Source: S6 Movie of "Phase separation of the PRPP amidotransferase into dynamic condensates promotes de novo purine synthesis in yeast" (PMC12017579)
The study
The authors work on PRPP amidotransferase, the rate-limiting enzyme of de novo purine synthesis, called Ade4 in budding yeast (Saccharomyces cerevisiae). They film where the enzyme is in living cells and test how this relates to purine bases, such as adenine, in the medium.

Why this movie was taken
It is a control for movies in which adenine is added. Cells were grown without adenine, and sterile water was given instead of adenine at t = 0 min. It is a further example of the same treatment as S5 Movie. Ade4 is tagged with the monomeric fluorescent protein mNeonGreen (Ade4-mNG). The colours are not explained in the caption; magenta is probably Ade4-mNG and cyan probably a transmitted-light image showing cell outlines. Single panel, 12 frames; the printed clock runs from -3 to 19 min, so frames are probably about 2 min apart. A magenta bar at the bottom edge of the last frame is not explained. Scale bar 5 µm.

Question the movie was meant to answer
What does the distribution of Ade4-mNG inside the cells look like before and after the mock addition, and does it change over time?

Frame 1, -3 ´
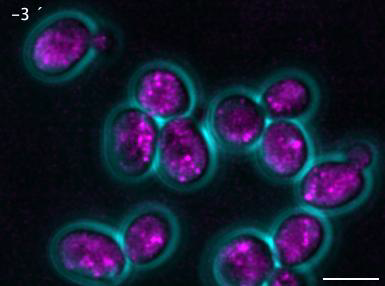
These budding yeast cells have no external adenine, so they must build their purines de novo. Ade4 commits PRPP to that pathway, using glutamine to make phosphoribosylamine, the first step toward IMP and then AMP and GMP. When adenine is available, yeast import it and join it to PRPP to make AMP directly, and purine nucleotides feed back to inhibit Ade4. The study asks whether the enzyme's location follows that demand. Here water replaces adenine, so the purine supply should not change, and any response would have to come from handling, dilution, imaging or time.

Three minutes before the water, Ade4-mNG (assuming it is the fluorescent channel) is partly clustered. Nearly every large cell holds several small bright puncta over a diffuse cytosolic pool, with one particularly bright punctum near the edge of some cells. Dimmer areas within several cells are probably vacuoles that exclude the enzyme. Two cells carry small buds, so at least these are in a division cycle, and their buds contain mostly diffuse signal. The puncta are probably Ade4 assemblies favoured by low purine levels, as reported for purine enzymes in yeast and mammalian cells, but this frame cannot show whether they are active, stored or aggregated enzyme.

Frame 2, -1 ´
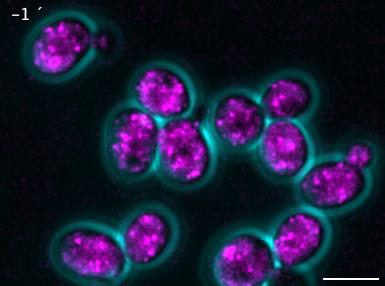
Ade4 stays clustered in the purine-synthesizing state, but its assemblies are mobile. Water has not yet been added, so this is baseline behaviour. Nearly every large cell again holds many small Ade4-mNG puncta, yet their pattern is largely redrawn within two minutes. In the touching trio, the cell whose puncta lined one side now has them across much of its cytoplasm, and the neighbouring round cell shows several where one edge cluster had dominated. In the same study's single-plane movie taken every second, such puncta change position within about 3 s, so individual ones cannot be followed here; exchange with the diffuse pool is also possible.

Puncta are more numerous and brighter in almost every cell, about 1.9 times as dense across the field, and the diffuse signal rises with them by roughly a third. New assembly alone would draw on the diffuse pool and should not brighten it, so a shift of the imaged layer or in detection probably contributes. This also fits one bud brightening while a cell at the field's edge loses its signal. That brighter bud now looks clumpy, so Ade4 clustering is probably not confined to mothers, as the earlier view of mostly diffuse buds might have suggested.

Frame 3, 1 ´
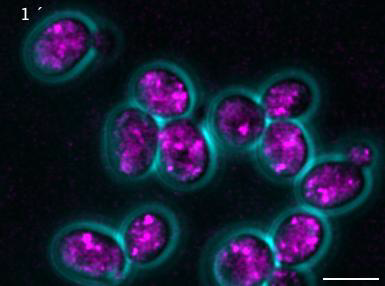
Ade4 remains clustered across the water addition, as expected if water leaves the cells' purine supply unchanged and they still depend on de novo synthesis. One minute after it, Ade4-mNG puncta persist in most cells, including the right-hand cell of the trio, where they surround a probable vacuole. The small bud still looks clumpy, supporting assembly in daughters too. The cells show no obvious swelling, so any osmotic shock from dilution was probably mild.

Almost every cell is dimmer and somewhat less punctate than two minutes ago, but the population only falls back between its two baseline levels, so this is no clear response to water. The size of the change differs between cells. The trio's left cell has lost most of its sharp puncta and looks mainly diffuse, while the nearby round cell has one dominant punctum where it had many. In the left cell the diffuse signal falls along with the puncta. Dissolving assemblies would instead feed the diffuse pool, so enzyme leaving the focal plane is the likelier cause, especially as a cell at the field's edge has regained signal. Because adjoining cells got the same water yet kept their puncta, a shared dissolving signal is unlikely; later frames should show whether these losses last.

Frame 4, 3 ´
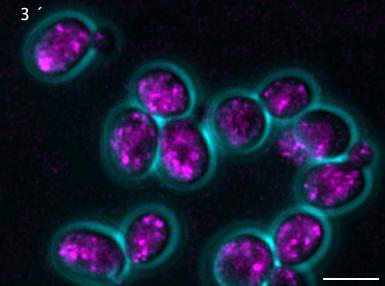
Ade4 stays assembled three minutes after the water, so the cells are still behaving as purine-synthesizing cells, and the local losses seen earlier do not spread. The trio's left cell has sharp Ade4-mNG puncta again, so its diffuse look was temporary. Puncta leaving the focal plane and returning would explain this, although quick dissolution and reassembly could too. The nearby round cell has now lost its dominant punctum and shows mostly fine, dim signal, while its neighbours keep bright ones, which again argues against a shared signal. The upper-left cell has a bright cluster at the end away from its bud, perhaps gathered or merged puncta.

One cell beside the budded cell has broken contact with the round cell and shifted by about a full cell width, roughly 4 µm, probably pushed by liquid flow or loosely attached. Its enzyme signal lies partly where the cell used to be and partly inside its new outline, most likely because it moved during the exposure series, so this should not be read as lysis or Ade4 leakage.

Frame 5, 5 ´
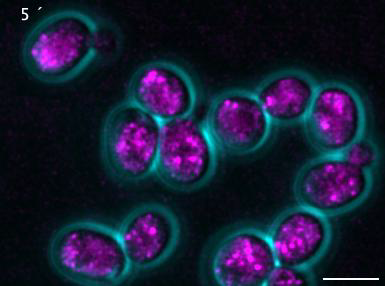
Ade4 is still assembled five minutes after the water, and the cell that was displaced keeps its enzyme. That cell has settled beside the budded cell in a more upright orientation, with Ade4-mNG back inside its outline in several bright clusters over a diffuse pool. This supports the earlier reading that it moved during imaging and did not leak. Being pushed or rolled evidently did not disperse its assemblies for long.

The nearby round cell again shows two bright puncta at its edge, beside a dim region that is probably its vacuole, so its loss of bright puncta was also temporary. Puncta drifting through the focal plane are the simplest explanation, though assemblies could also be turning over. In the upper-left cell, the tight cluster has spread into a broader bright area on the same side, away from its bud. Both visible buds lose their sharpest puncta, but neither loses its overall signal, so their Ade4 looks more diffuse without being depleted. Most other cells keep many puncta, so these remain local fluctuations without a shared response to water.

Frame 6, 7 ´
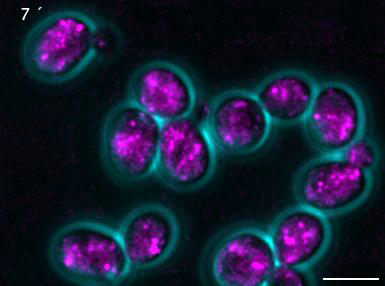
Seven minutes after the water, Ade4 is still assembled in most cells, so the population shows no sign of purine sufficiency. In the same study's movie with added adenine, most cells have already lost most of their puncta by this time. What changes here is where the assemblies sit. In the cell beside the budded one, the brightest Ade4-mNG shifts from one half to the opposite flank, and the round cell's paired edge puncta give way to a single elongated patch. That patch could be two assemblies meeting, or one moving during exposure.

In both budded cells, bright puncta now lie nearer the bud neck, and the buds again contain clumpy signal, a small punctum in the upper-left one. The buds' loss of puncta was therefore temporary. Assemblies might pass through the neck or form inside the bud, but no crossing is visible, and random drift or focus could give the same pattern. Without steady loss of puncta or diffuse signal, bleaching or handling damage is not yet evident.

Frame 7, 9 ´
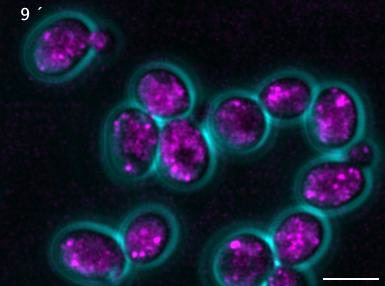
Ade4 is still clustered nine minutes after the water, and its assemblies keep rearranging within each cell without dissolving across the population. The trio's left cell shows this best: a broad bright area of Ade4-mNG has given way to a few discrete puncta near the cell edge, around a mostly diffuse interior. Its right neighbour now has bright puncta at one end and a dark centre, probably a vacuole confining the enzyme to the surrounding cytoplasm. Breakup of a large cluster would fit the left cell, but so would separate puncta drifting apart or through focus.

The two buds change in opposite directions. The upper-left bud fills with diffuse signal that appears continuous with its mother through the neck, suggesting a shared cytosolic pool, while the other bud dims to a few puncta. Opposite changes in the same medium argue against a common response to water; small tilts or local focus differences probably explain much of this.

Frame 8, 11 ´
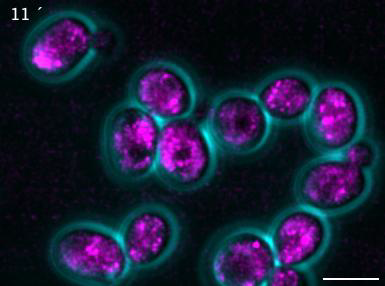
Eleven minutes after the water, the cells still keep Ade4 assembled, and the rearrangements continue to reverse. In the trio's left cell, Ade4-mNG is again concentrated in a broad bright area beside its neighbours, where two minutes ago there were a few scattered puncta, so the apparent breakup was not lasting. Most other cells brighten too, though the round cell does not. Puncta drifting together or into focus would explain this without new assembly. The trio's left cell now also shows a dark pocket, the right cell keeps its dark centre as the puncta around it change, and the round cell shows a dark centre of its own. Such gaps fit an organelle that excludes the enzyme, probably the vacuole, though the nucleus is possible.

The upper-left cell again gathers bright signal at the end away from its bud, perhaps because organelles leave more cytoplasm there. The buds have swapped: its own bud is now dim and the other is brighter, which supports focus or tilt over a directed loss of Ade4.

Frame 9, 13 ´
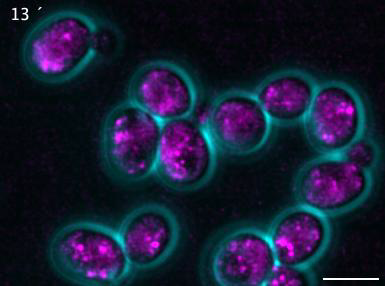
Thirteen minutes after the water, Ade4 remains assembled, with no population-wide shift to a diffuse state. In the trio's left cell, the brightest Ade4-mNG has moved from beside its neighbours to the opposite, outer flank, leaving mostly diffuse signal behind. In the separate pair, the larger cell now shows several well-separated, bright puncta instead of a broad patch, and its partner has one dominant punctum among weaker ones. Small assemblies may have merged into fewer, larger ones, but movement into better focus fits equally well, and similar changes have reversed before.

The trio's right cell no longer has a central gap; a smaller dark region lies toward its outer side. A vacuole that moves or is cut at another level would explain the change.

A small patch of signal beside the round cell has brightened, where a small dark body has lain in the gap between that cell and the trio since the start. It is perhaps a small bud coming into focus, though its outline is unclear.

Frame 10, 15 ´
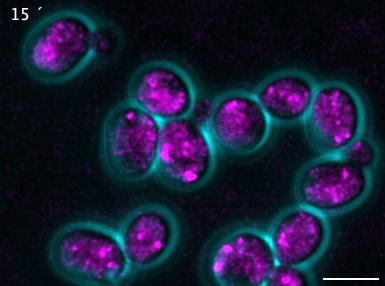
Fifteen minutes after the water, Ade4 is still assembled, and its larger clusters appear in different cells from before, with no net trend. In the trio's right cell, scattered Ade4-mNG puncta give way to two large, bright clusters, one beside its left neighbour and one at the free end. The left neighbour changes the opposite way: its bright outer flank is gone, leaving one sharp punctum at one end and mostly diffuse signal. In the smaller cell of the separate pair, two well-separated puncta replace one dominant punctum among weaker ones.

Puncta meeting and parting, or moving through focus, would explain these changes; real growth and dissolution of assemblies remain possible. Since neighbours change in opposite directions, a shared purine signal is again unlikely. Diffuse signal also persists, so Ade4 is not being steadily lost.

The small patch beside the round cell now fills a rounded body: its peak is weaker, but its overall signal is not, consistent with a small bud holding mostly diffuse enzyme, though its mother is unclear.

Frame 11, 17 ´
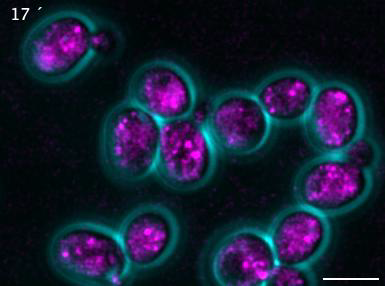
Seventeen minutes after the water, Ade4 is still assembled in most cells, and large clusters again prove short-lived within individual cells. In the trio's right cell, the two large Ade4-mNG clusters are replaced by several separate, medium-sized puncta, while its left neighbour goes from one sharp punctum to a row along its outer flank. The large cell at the lower edge loses its bright outer-edge puncta and now has clusters on the side facing its neighbours. Loose groups of mobile puncta coming together and separating would explain this without assembly or dissolution, though focus and turnover remain alternatives.

In the upper-left cell, one bright punctum lies on the mother's side of the bud neck and another just inside the bud, which was dim before. Passage through the neck is possible, but no crossing is seen, and local assembly or focus would look the same. The other bud dims, so the buds still show no common trend. In the larger cell of the separate pair, a bright punctum appears in a tiny protrusion beside its partner, perhaps a newly emerging bud that already holds an assembly, though one frame cannot establish this.

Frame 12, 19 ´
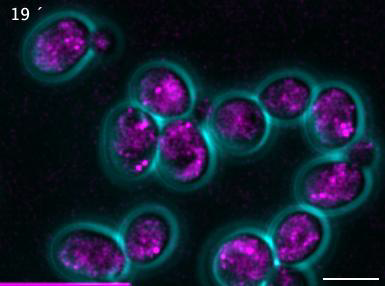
Nineteen minutes after the water, Ade4 is still assembled in most cells, so neither handling nor time has triggered general dissolution. In the same study's movie with added adenine, puncta are almost all gone by 11 min. In the trio's right cell, scattered Ade4-mNG puncta have given way to a bright crescent around a dark region. That region is probably a vacuole, with enzyme crowded into the cytoplasm between it and the cell edge. Its left neighbour exchanges the row on its outer flank for two sharp puncta at one end and a cluster at the other, and the rightmost cell gathers puncta at the end near the adjacent bud.

The round cell beside the trio and the larger cell of the separate pair look more diffuse. The whole field is slightly dimmer than before, perhaps from bleaching or focus, without becoming less punctate. Earlier losses like these reversed, and this last frame cannot show whether these will. Across the movie, then, individual assemblies move or turn over while the clustered state persists, as expected if cells keep relying on de novo synthesis. Enzyme activity itself is not measured here.

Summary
These yeast grow without adenine, so they must make purines through the pathway that Ade4 commits PRPP to. Before the water (−3 and −1 min), Ade4-mNG forms many small puncta over a diffuse cytosolic pool, largely excluded from dark regions that are probably vacuoles. Puncta and diffuse signal rise together in almost every cell at −1 min and fall back at 1 min, so that swing began before the water. Puncta are still present in most cells in every later frame to 19 min. Within cells the pattern is redrawn between frames. The trio's left cell loses sharp puncta at 1 min, together with diffuse signal, and regains them by 3 min; large clusters appear and disperse in different cells. One cell is displaced by about its own width around 3 min, yet it has settled by 5 min and still holds puncta. The clustered state therefore persists although its arrangement changes. This fits an unchanged purine supply, which low-purine assembly of Ade4 would predict. Mobile particles passing through focus probably explain much of the fluctuation, since similar puncta filmed every second in the same study change position within about 3 s, but turnover is possible. Enzyme activity and purine levels were not measured.

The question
Ade4-mNG is distributed as numerous puncta plus a diffuse pool both before (−3, −1 min) and after (1–19 min) the mock addition. Positions and apparent sizes of puncta change constantly, but no population-wide loss follows the water; 3, 9, 13 and 19 min show this well. Puncta density after the water stays within the range of the two baseline frames and shows no downward trend, whereas in the adenine movie of the same study about two thirds of the puncta are lost by 7 min and almost all by 11 min. The movie answers clearly that handling and water do not cause general dissolution over 19 min. It answers only partly whether assembly changes slightly: the field is a little dimmer at 19 min, a few cells, such as the round cell beside the trio, then look more diffuse, and focus, bleaching and turnover cannot be separated in these images.

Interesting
1. Cells under the same conditions differ. The round cell beside the trio is usually dimmer, with fewer bright puncta than its neighbours and almost none at 19 min, although it had many at −1 min. It may differ in purine level, Ade4 amount, vacuole size or cycle stage, or sit differently in focus. Moderately sure of the difference, unsure of the cause; test with whole-cell stacks, Ade4 quantification and a cell-cycle marker.

2. Large clusters are short-lived, and in the upper-left cell bright signal repeatedly gathers at the end away from the bud, most clearly at −1, 5 and 11–15 min. This could be loose grouping or chance overlap of fast puncta, reversible fusion, or cytoplasm crowded by organelles. Fairly sure the clusters change, unsure why; test with fast volumetric tracking, a vacuole dye, and photobleaching of single puncta.

3. Small buds contain Ade4, sometimes as puncta (for example 1, 3, 9 and 17 min). Daughters may inherit assemblies or form their own. At 17 min a punctum also appears in a tiny protrusion of the larger cell in the separate pair, perhaps a new bud. Fairly sure of the puncta, but no passage through the neck was seen; test by photoconverting mother Ade4 and following the bud.

